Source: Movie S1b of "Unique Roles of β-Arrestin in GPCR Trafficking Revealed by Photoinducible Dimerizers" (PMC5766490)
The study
The authors use a pair of plant proteins, CRY and CIB, which bind each other when CRY absorbs blue light and separate in the dark, to control when β-arrestin meets the β2-adrenergic receptor (ADRB2) in living cells, and ask how this affects receptor trafficking.

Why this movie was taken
It is part of the basic test of the light-controlled system. HEK293 cells stably express two fusion proteins: ADRB2 carrying a SNAP-tag and CIB, and β-arrestin 2 carrying CRY and mCherry. This movie shows only the β-arrestin fusion, displayed in green (the fluorophore is mCherry); the receptor is not shown here. It is a single-panel confocal view, one image per minute, with the clock running from -5 to 30 min. Cells were stimulated with a 440-nm laser for 30 min; negative times are presumably before stimulation. No receptor ligand is mentioned for this movie. Scale bar 20 µm.

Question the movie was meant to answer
Does blue light change the distribution of the β-arrestin fusion within the cells, and if so, when and how?

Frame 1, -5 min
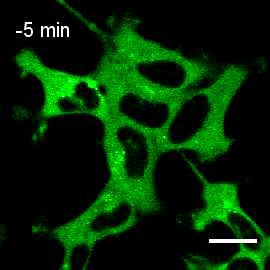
These HEK293 cells hold β-arrestin 2-CRY-mCherry in a dispersed cytosolic pool, apparently largely unassociated with the receptor. The fusion fills the cytoplasm out into thin processes, with no continuous rim at the cell edges. The large dark ovals are most likely nuclei; β-arrestin 2 is known to carry a nuclear export signal, which would explain its exclusion. Expression differs modestly between cells. In the companion receptor movie of these same cells, labelled ADRB2 instead outlines the plasma membranes, so the two partners start apart.

Normally, agonist-bound ADRB2 is phosphorylated by GRKs and then recruits β-arrestin, which links it to AP2 and clathrin for endocytosis. Here the CRY-CIB pair is meant to bypass that: blue light should make CRY bind the CIB on the receptor's tail, bringing arrestin to ADRB2 without ligand. The experiment asks whether this contact moves arrestin to the plasma membrane, and whether it then gathers into endocytic structures. mCherry can be imaged with longer wavelengths that CRY hardly absorbs, so a dark baseline is possible.

A few bright bodies already sit beside some nuclei and along one cell's border. The two largest, in the left-hand and lower-right cells, carry little receptor signal in the companion movie, so they are probably fusion aggregates or mCherry persisting in lysosomes rather than receptor endosomes. Some finer perinuclear specks do overlap faint receptor label. Later puncta must be judged against these, remembering that CRY2 can also cluster with itself in blue light.

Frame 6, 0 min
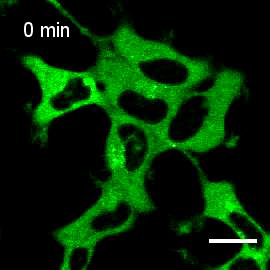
Β-Arrestin 2-CRY-mCherry stays dispersed in the cytosol up to time zero. Across these five minutes no cell develops a plasma-membrane rim, the nuclei stay dark, and no wave of new puncta appears. Imaging mCherry therefore does not seem to trigger detectable CRY-CIB recruitment by itself, so later redistribution can be compared with a steady baseline.

The cells themselves are active. Thin edges ruffle and withdraw, most clearly the lobe retracting from the lower-right cell, probably through ordinary actin turnover. In the left-hand cell, the cytoplasmic strand that divided the dark nuclear area breaks up and fades by -2 to 0 min, leaving one irregular profile. This was probably a fold of a lobed nucleus turning or leaving the optical section, not arrestin entering or leaving the nucleus.

The compact bright body beside that nucleus persists and is several micrometres wide, large for a typical endosome; an aggregate or cytoplasm filling a nuclear indentation is likelier. The smaller perinuclear puncta shift and flicker without a clear increase.

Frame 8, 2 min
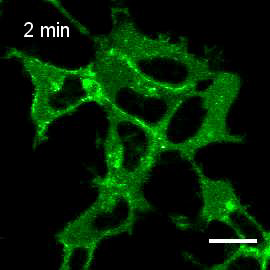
Β-Arrestin 2-CRY-mCherry is leaving the cytosol and collecting on membranes within two minutes of blue light, as expected if photoactivated CRY binds CIB on ADRB2. At 1 min the cytosol is already dimmer and grainier, and faint lines mark some cell contacts. By 2 min the contacts are sharply outlined, the left-hand cell has a patchy rim, and these lines match the receptor-bearing membranes in the companion movie of the same cells. Contacts probably stand out because two membranes lie together there.

Recruitment is uneven. Cytosolic signal falls by roughly 37-50% in most cells but only about 26% in the right-hand cell, which stays largely diffuse. The companion movie supports a reason: that cell's outer edge carries less than half the receptor signal of its neighbours' edges, so its arrestin has few docking sites. Some of the shared dimming could still be bleaching.

Perinuclear patches stay bright as the cytosol drains; a few overlap faint internal receptor label, so capture there is possible, as is CRY clustering. The left-hand cell's compact body also stays bright but has little receptor signal, so it is neither simple cytoplasm nor newly formed endosomes. Fine protrusions now show on the upper cell. Receptor label already marked such ruffles before light, so membrane-bound arrestin is probably revealing them rather than light creating them. No clear wave of endosomes has formed yet.

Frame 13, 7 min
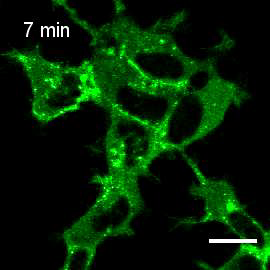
Β-Arrestin 2-CRY-mCherry is now gathering into puncta as well as lining membranes, which suggests that light-tethered ADRB2 is being clustered and internalised. From about 4 min, and clearly by 5-7 min, bright spots multiply in the cytoplasm between the two upper nuclei, in the left-hand cell and in the cells below. In the companion movie of the same cells, receptor spots appear in these places over the same minutes, and most arrestin puncta carry receptor. ADRB2 normally binds arrestin only weakly or transiently (PMC9681205); the CRY-CIB link could instead carry arrestin into endosomes. CRY self-association may still help gather the complexes: in COS7 cells mCherry-CRY2 formed no visible clusters when free in the cytosol but aggregated once CIB1 had drawn it to membranes (PMC5601944).

The right-hand cell, which began with about as much arrestin as its central neighbour, stays mostly diffuse, so light and CRY expression alone seem insufficient; its weak receptor signal fits this. The left-hand cell's compact, receptor-poor body persists at about 3.5-4 µm. It looks like part of a patchy border cluster because receptor-bound arrestin has lit the neighbouring contact and nearby puncta.

The left-hand cell also withdraws its lower tail, leaving a bright, nearly continuous rim, while the upper cell extends spikes. Both could be ordinary motility, as ruffling preceded the light.

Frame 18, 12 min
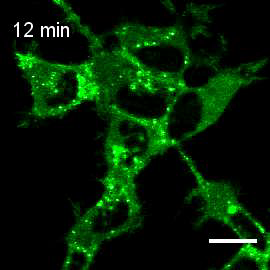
Β-Arrestin 2-CRY-mCherry is shifting partly from membrane lines into more numerous, more discrete puncta, probably because receptor-arrestin complexes are being internalised and their carriers are delivering them to early endosomes. Between the two upper nuclei, the sharp contact line of 7 min turns beaded and blurred by 9-10 min, and arrestin's excess over the cytosol there falls by about 40% by 12 min, while round spots build up beside it. By 11-12 min spots also line the upper nucleus and are scattered through the lower cells. Continued blue light should keep arrestin tethered during this traffic.

The surface is not being emptied, however. In the companion movie receptor still outlines the same contacts strongly, most puncta carry receptor, and the left-hand cell's rim, though patchier, shows no steady loss of arrestin. Internalisation therefore probably takes only part of the surface pool.

Receptor-free CRY clusters are a weaker explanation for most of these puncta, because they contain receptor and because the right-hand cell, lit equally but poor in receptor, remains almost free of them; CRY could still cross-link tethered receptors. That cell extends a ruffling process outward, so it is still active. The lower-right cell's pre-existing bright body persists without receptor and should not be counted as new uptake.

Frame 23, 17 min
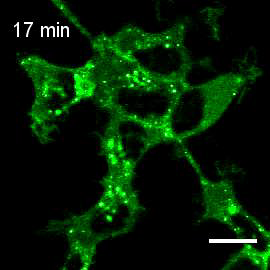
Β-Arrestin 2-CRY-mCherry is now being consolidated rather than freshly redistributed, probably as endosomes carrying tethered ADRB2 mature, cluster and fuse. In the column of cells below the upper pair, the spots become larger and rounder without a clear fall in number, some reaching about 2 µm or more across by 14-17 min. That is far too large for single coated pits and big even for one early endosome, so some are probably unresolved endosome clusters. Most of the large bodies carry receptor in the companion movie of these cells, which favours endosomes over free CRY clusters. A few beside the column's upper nucleus are rich in arrestin but poor in receptor, where bright material already lay before light, so the population is mixed.

Between the two upper nuclei, puncta rearrange within a compact juxtanuclear group, where dynein often gathers endosomes in other cells. One-minute sampling shows no individual fusion.

The right-hand cell keeps its diffuse pool but gains a few small puncta from about 13-14 min, so its response may be weak rather than absent. Its outer process pulls back into ragged ruffles, while the left-hand cell pushes a ruffled lobe from its lower edge; both fit the motility seen before light. The left-hand cell's border patch persists as a mixture: the old receptor-poor body, receptor-bearing bodies beside it, and the membrane contact.

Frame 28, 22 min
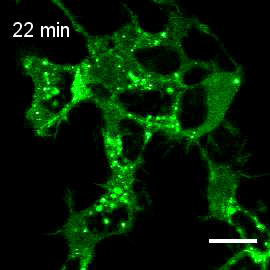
Β-Arrestin 2-CRY-mCherry has settled into a near-steady punctate distribution, with sorting and rearrangement now outweighing new recruitment. In the left-hand cell, irregular perinuclear patches resolve into round, separate bodies by 20-22 min, and the lower cells keep similar large bodies beside the nucleus. This fits endosomes maturing while sustained light holds arrestin on ADRB2, though condensing CRY clusters could also round up. A few bodies appear within dark nuclear profiles, probably in cytoplasm above or indenting the nucleus.

Spots also change position along the thin strand below the upper pair, suggesting vesicle transport, but one-minute sampling cannot follow individuals. Beaded lines along the neighbouring contact at 21-22 min suggest that some arrestin remains at or near membranes, so surface complexes are not fully used up.

The right-hand cell stays mostly diffuse, though the spot at its tip grows. It withdraws its outer ruffles, while the left-hand cell's lower lobe draws into a straighter edge. Motility continues in cells with strong and weak arrestin responses alike.

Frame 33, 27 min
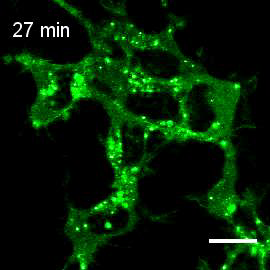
Β-Arrestin 2-CRY-mCherry stays mainly in puncta under continuing light, and compartments still appear to be merging or docking. Over the lower cell's nuclear profile, two separate bodies about 5 µm apart at 23 min close to about 4 µm at 24 min, touch at 25 min and look like one body, about 2.3 µm wide, at 26-27 min. Both carry receptor in the companion movie, and the single body holds roughly the signal of the two together in each channel, so the smaller one probably did not just slip out of focus. This is the best candidate so far for endosome fusion, though tight docking or coalescence of CRY-linked membranes would look alike. The juxtanuclear group between the two upper nuclei remains as closely packed, distinct spots, so not everything merges.

The right-hand cell is now clearly a delayed, weak responder: a round body gathers beside its nucleus at 26-27 min, while most of its arrestin stays diffuse. This body and the spot at its tip contain receptor, so even its small receptor supply is being collected with arrestin. Scarce receptor-CIB is the likeliest limit.

Meanwhile the lower-right cell's thin connection toward the right-hand cell fills into a thick cytoplasmic column from 23 to 25 min, then narrows. The left-hand cell ruffles below, then extends an upper process. Both probably reflect ongoing actin-driven motility.

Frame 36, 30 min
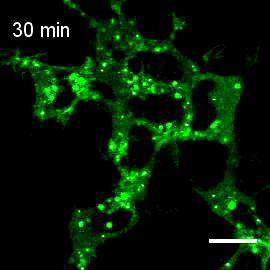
Β-Arrestin 2-CRY-mCherry remains in discrete bodies to the end of illumination, as expected if continuous light keeps CRY attached to receptor-CIB on endosomes. Sorting still continues: between the two upper nuclei, the tight juxtanuclear group loosens into rounder, separate bodies by 29 min, probably through endosome movement and merging. At 30 min the left-hand cell's dense border patch also opens into separate bodies; in the companion merge, receptor-rich ones lie beside the old receptor-poor body. The final frame is displayed darker, so the thinner cytosolic haze there is not extra recruitment. Over the lower cell's nuclear profile, the former pair stays as one round, receptor-bearing body, strengthening the case for fusion without excluding coalescence of CRY-linked membranes.

The right-hand cell keeps its large diffuse pool, with its perinuclear body still present, so its response remains limited.

Cell shape also keeps changing. Below the upper pair, two thin strands become one by 29 min, probably as cytoplasm is drawn together, and fine spikes appear beneath. The column toward the right-hand cell thins again.

Overall, arrestin moved to membranes within about two minutes of light, then into puncta that enlarged. The receptor movie of the same cells shows receptor entering the same bodies while much stays at the surface. Reversal in darkness cannot be judged from these cells.

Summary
In these HEK293 cells, blue light should make CRY on β-arrestin 2 bind CIB on ADRB2, joining arrestin to receptor without agonist. From -5 to 0 min the arrestin fusion stayed dispersed in the cytosol and out of the nuclei, with a few pre-existing bright bodies. By 2 min of light it had left much of the cytosol and outlined cell contacts and some free edges, where the companion movie of the same cells shows receptor. From about 4 min puncta multiplied, and by 12 min one sharp contact line had lost some arrestin and become beaded while spots built up beside the nuclei. From about 14 to 30 min the bodies grew larger and rounder, without a clear fall in number. Most carried receptor. The likeliest reading is that part of the tethered surface pool was internalised and its endosomes clustered or fused. The right-hand cell, poor in receptor, responded late and weakly. Throughout, cells ruffled, retracted and extended processes, as they had before light.

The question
Yes: the β-arrestin fusion redistributes soon after blue light starts. The -5 and 0 min frames show a stable, diffuse pool; 1-2 min shows cytosolic loss with gain at membranes; 4-12 min shows puncta forming; and 14-30 min shows them enlarging. The dimming is a step in the first 2-3 min, then the total signal stays level, unlike steady bleaching. The timing and steady baseline point to light as the trigger, although no unlit or CIB-lacking cells are shown. This movie alone cannot show how, but the receptor movies of the same cells help: about 75-90% of arrestin puncta carry receptor after 7 min, so recruitment to ADRB2 followed by endocytosis fits better than receptor-free CRY clusters. CRY could still cross-link receptors, and no endosome marker proves that each body is internal. Dark reversal is not in this movie; in the paper's dark-reversal movies of other cells, arrestin puncta peak near 28 min and largely fade by about 44 min, presumably after the light stops, while receptor bodies are still present.

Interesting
First, the right-hand cell began with about as much arrestin as its central neighbour yet stayed mostly diffuse, with a perinuclear body only at 26-27 min. Its outer edge has less than half the receptor signal of its neighbours' edges, which makes scarce receptor-CIB the likeliest cause, from one cell. Measuring many cells could test whether the receptor-to-arrestin ratio predicts the response.

Second, puncta coarsen, and two receptor-bearing bodies over the lower cell's nuclear profile become one between 23 and 26 min, with roughly their combined signal. Enlargement is fairly certain, fusion moderately so. Faster three-dimensional imaging with Rab5 or EEA1 could separate endosome fusion from docking or CRY-driven coalescence; dynamin inhibition and cells lacking receptor-CIB would test whether puncta need endocytosis and receptor.

Third, not every bright body is a receptor endosome. The left-hand cell's compact body and the lower-right cell's body predate light and stay receptor-poor to 30 min, while some perinuclear specks overlapped faint receptor label before light. The large bodies may be aggregates or lysosomal mCherry; the specks may be internal receptor that captures arrestin early. I have low confidence in both identities. Lysosome and Golgi markers, with surface and internal receptor labelled separately, could test them.

